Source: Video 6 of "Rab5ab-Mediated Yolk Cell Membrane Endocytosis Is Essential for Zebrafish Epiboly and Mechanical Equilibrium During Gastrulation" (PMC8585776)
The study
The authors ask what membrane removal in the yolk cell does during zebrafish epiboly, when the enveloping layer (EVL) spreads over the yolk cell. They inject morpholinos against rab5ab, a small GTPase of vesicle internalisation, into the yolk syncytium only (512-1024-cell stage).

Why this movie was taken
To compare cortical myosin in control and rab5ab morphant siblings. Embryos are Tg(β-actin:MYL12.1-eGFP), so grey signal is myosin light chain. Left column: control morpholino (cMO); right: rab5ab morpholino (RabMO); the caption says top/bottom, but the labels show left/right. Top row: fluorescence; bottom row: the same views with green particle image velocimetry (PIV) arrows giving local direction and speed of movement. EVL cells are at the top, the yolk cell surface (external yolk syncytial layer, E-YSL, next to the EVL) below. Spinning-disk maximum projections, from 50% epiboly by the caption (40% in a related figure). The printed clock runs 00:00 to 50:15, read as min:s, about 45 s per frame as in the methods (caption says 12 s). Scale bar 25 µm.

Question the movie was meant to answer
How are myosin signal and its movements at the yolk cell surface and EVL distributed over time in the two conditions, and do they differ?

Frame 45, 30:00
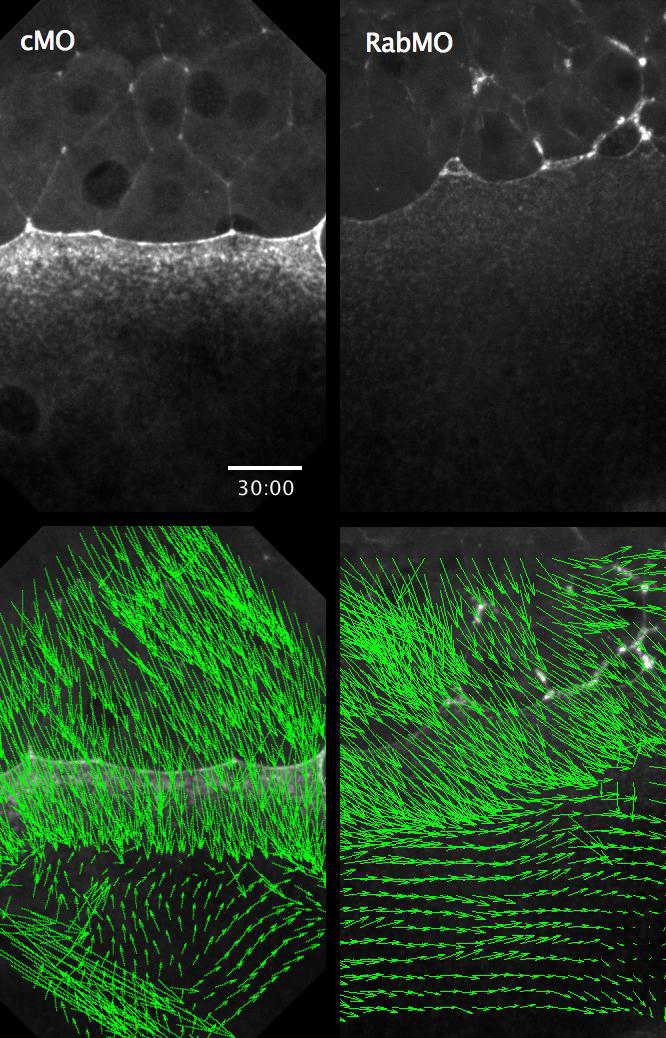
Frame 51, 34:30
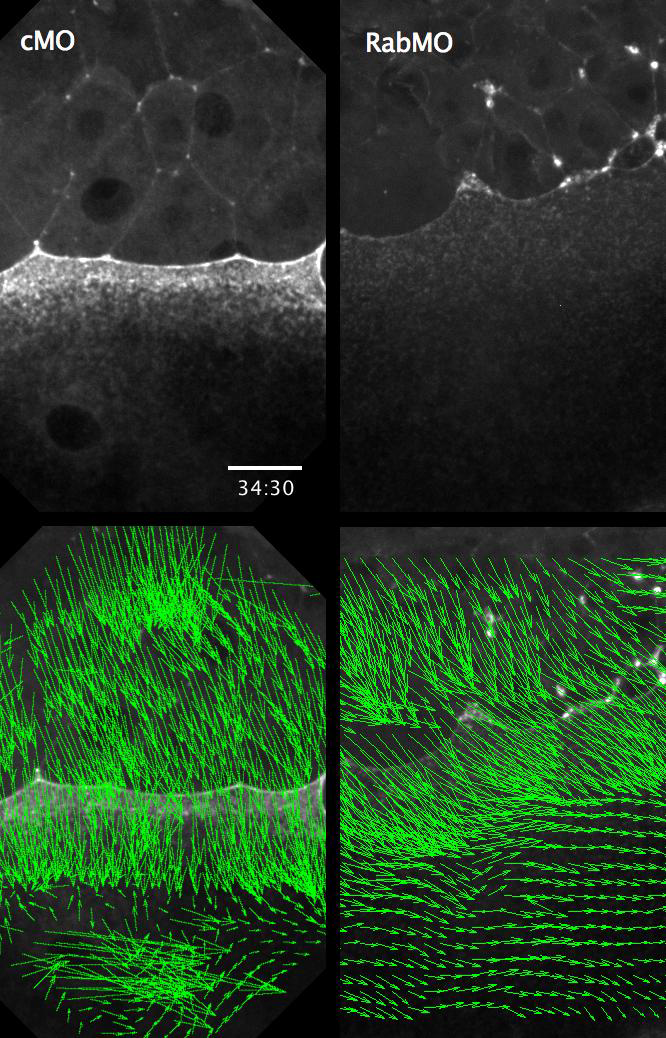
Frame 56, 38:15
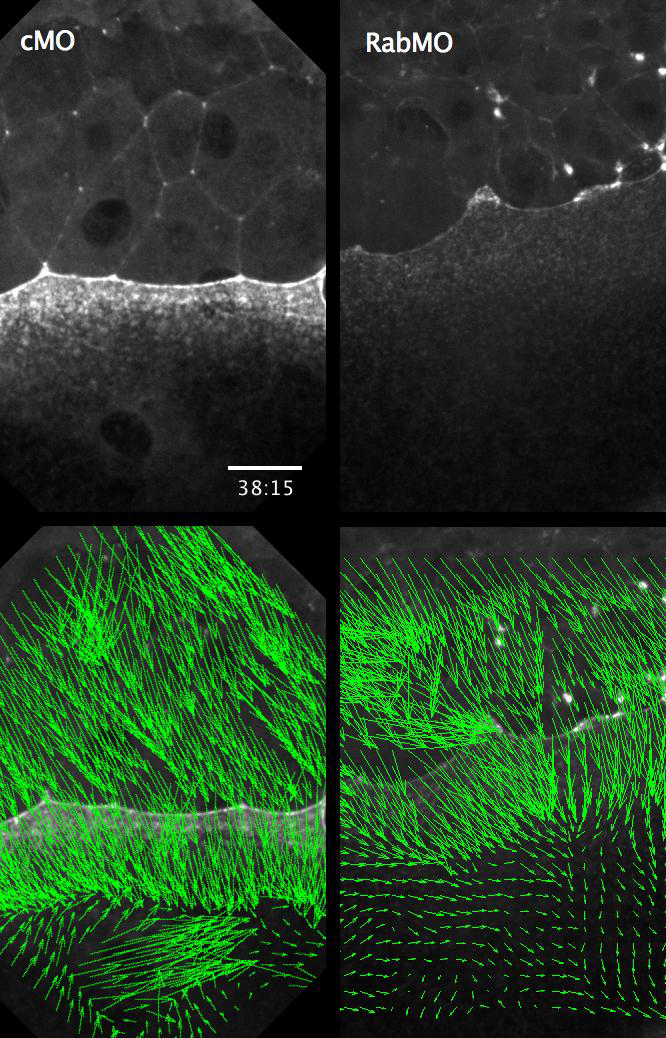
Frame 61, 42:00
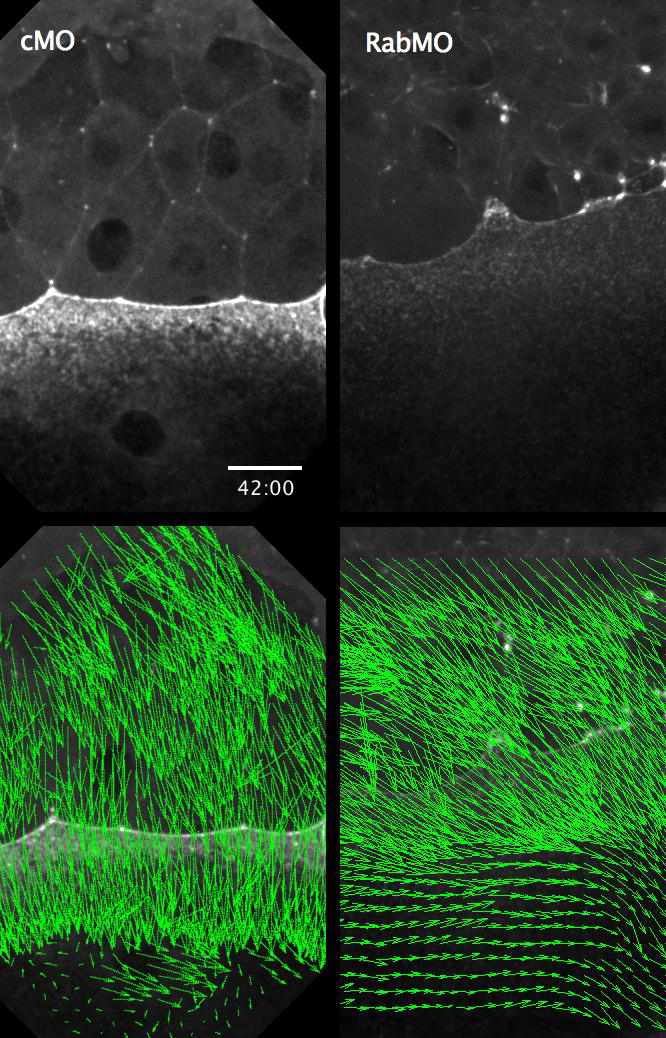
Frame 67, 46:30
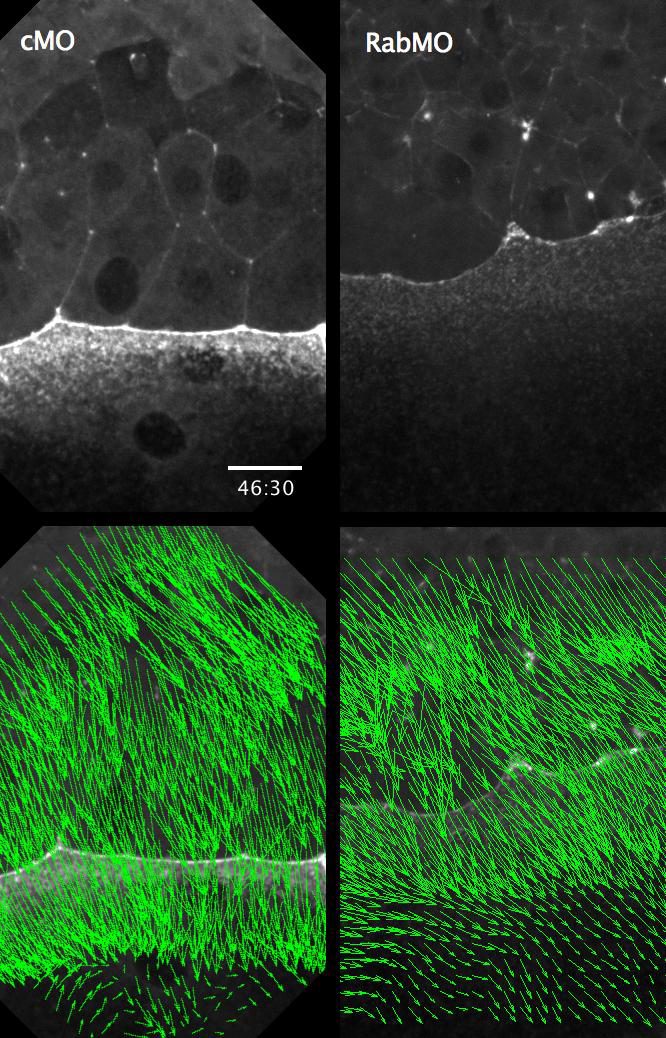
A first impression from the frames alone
Margin tightening starts late, just as animalward cortical inflow fades: a possible handover between two drives in one embryo. Seen: the followed marginal edge keeps about 46-47 µm for the first 27 min or so, then shortens steadily from about 28-30 min to roughly 39-41 µm, flattening and gaining myosin. Over the same period the inflow beyond the belt falls from about 0.5 µm/min to almost nothing, while margin speed does not drop and rises slightly. Established: flow-friction in the yolk cortex and circumferential constriction have both been proposed to drive EVL spreading, and constriction can only pull usefully once the margin nears or passes the equator. Inference: this embryo may be passing from flow-dominated to constriction-dominated advance, with no speed gap between them. The near-constant closing speed of margin and distant cortex (about 2 µm/min) means slow whole-embryo drift could mimic the loss of inflow, but drift would not shorten an edge.

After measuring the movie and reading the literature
Cell edge shortens; no handover of drives shown
In one control zebrafish embryo one of two followed front-row skin cell edges shortens by about a fifth late in the movie, but the yolk-surface flow had begun to weaken earlier, so the movie does not show one driving mechanism handing over to another.

The tests that a handover needs are missing: a fixed reference against drift, inflow late in the movie at a fixed distance, and more than one staged embryo.

The enveloping layer of a zebrafish embryo spreads over the yolk with its front joined to a contractile myosin belt. Two motors are already accepted: friction against myosin flowing towards the front, and circumferential tightening of the belt once the front passes the equator. The first reader proposed that this control embryo shows the change from one to the other.

The edge observation is real for one of two edges tracked. The long leading edge goes from 46 to 48 µm, stays within 2% of plateau until about 22 min, then shortens to 39 µm, with the clearest bend near 31 min. Geometry alone would give 3-6% for a 50-60% start, assuming a 350 µm radius. The neighbouring edge loses only about 5%. Flattening starts at about 10 min and edge myosin rises before 18 min, so 'tightening starts late' holds only for length. Late edge myosin is clipped.

The flow observation is half right. At 60-75 µm from the front, with nuclei masked and a known shift recovered, inflow falls from 0.54 to 0.18 µm/min by about 35 min. After that too little yolk is visible and nuclei enter, so 'almost nothing' at the end cannot be compared fairly.

The handover does not follow. About a quarter of the inflow had gone by 9 min, before any shortening. Closing speed stays at about 2.0-2.2 µm/min, as slow drift or rotation would give, though the belt does not follow a uniform shift, so drift is neither proved nor excluded. Against my reading, a second inflow drop comes at about 27 min, and nearer the front at short lag the main drop falls in frames 45-54; both are close to the edge's bend. With one embryo this coincidence cannot be weighed. Nothing in the movie measures force or friction.

In one wild-type embryo (Video 2) one of two edges shortens by 19% over 40 min beside a neighbour that changes little, so the edge behaviour looks ordinary. No other movie opened tests the timing.

The paper shows control flow at one time point, elongated front cells at one stage and belt narrowing with time. Margin shrinkage and straightening, and flow followed by ring contraction, are standard statements in papers opened. Commitment: ordinary narrowing beside a gradual, possibly drift-driven velocity trend, about 70%; a real handover in this embryo, about 12%.

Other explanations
1. Whole-embryo drift or rotation explains the inflow fall and margin speed-up. For: margin gains about 0.4 µm/min, inflow loses about 0.35, closing speed flat. Against: over the window where both are measured (to 37 min) the margin gains only about 0.2, and the belt at 8-16 µm does not follow steadily (0.99, 1.04, 1.05, 0.81, 0.90, 1.00, 1.10, 1.15). No fixed reference. About 50% for most of the decline; compatible with the best explanation.
2. True fading of cortical inflow. For: seen at fixed distance with nuclei masked and validated PIV; margin gain alone falls short of the inflow loss by 37 min. Against: not separable from a common shift. About 35%.
3. Handover from flow-friction to constriction (first reader). For: second inflow drop near the edge's bend. Against: first drop precedes shortening; only 1 of 2 edges shortens strongly; no late inflow; no force or friction measured. About 12%.
4. Sphere geometry alone: -3 to -6% after 20 min for a 50-60% start, assuming a 350 µm radius, against -20% for this edge and -14% for two. About 5% as sole cause of the long edge; it could account for the neighbour.
5. Nucleus artefact in late PIV: a dark nucleus-like hole moves sideways from x 9.5 to 48 µm in frames 46-58 with y 139-147 µm. Accounts for late sideways arrows, not the earlier decline.

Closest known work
Nearest opened: PMC12912265 (passages). It says actin and myosin flow to the margin from late blastula and that past the equator the band begins to contract circumferentially and pulls the EVL, citing Behrndt 2012. Same order of drives as the first reader's idea; no single-edge timing or fading of flow in one embryo in the passages read. What is left as new: only the uncontrolled timing in this one embryo.
PMC13139408 (passages): leading edge lengthens before the equator, shrinks after it, straightens early; modelled. No myosin flow time course seen.
PMC13377027 (passages): plots retrograde YSL flow against distance from the boundary at 6 hpf; no handover seen.
PMC8585776 (source).
Not read: Behrndt 2012, known through these papers, and Hernandez-Vega 2017 (the id tried was not in the open collection). Both may contain time courses.

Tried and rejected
First junction tracker jumped to the neighbouring vertex (discarded; replaced). Automatic darkest-blob search for nuclei jumped between objects (replaced by local tracking). EVL-band velocities near zero in early blocks come from the printed label. Belt 2-8 µm correlation mostly gave no peak. The RabMO panel was inspected, not measured: margin oblique, cells change shape and leave the field. Video 2 spots as a drift reference: they move slowly animalward, then change direction or the tracker jumps near the belt, so no use was made of them.

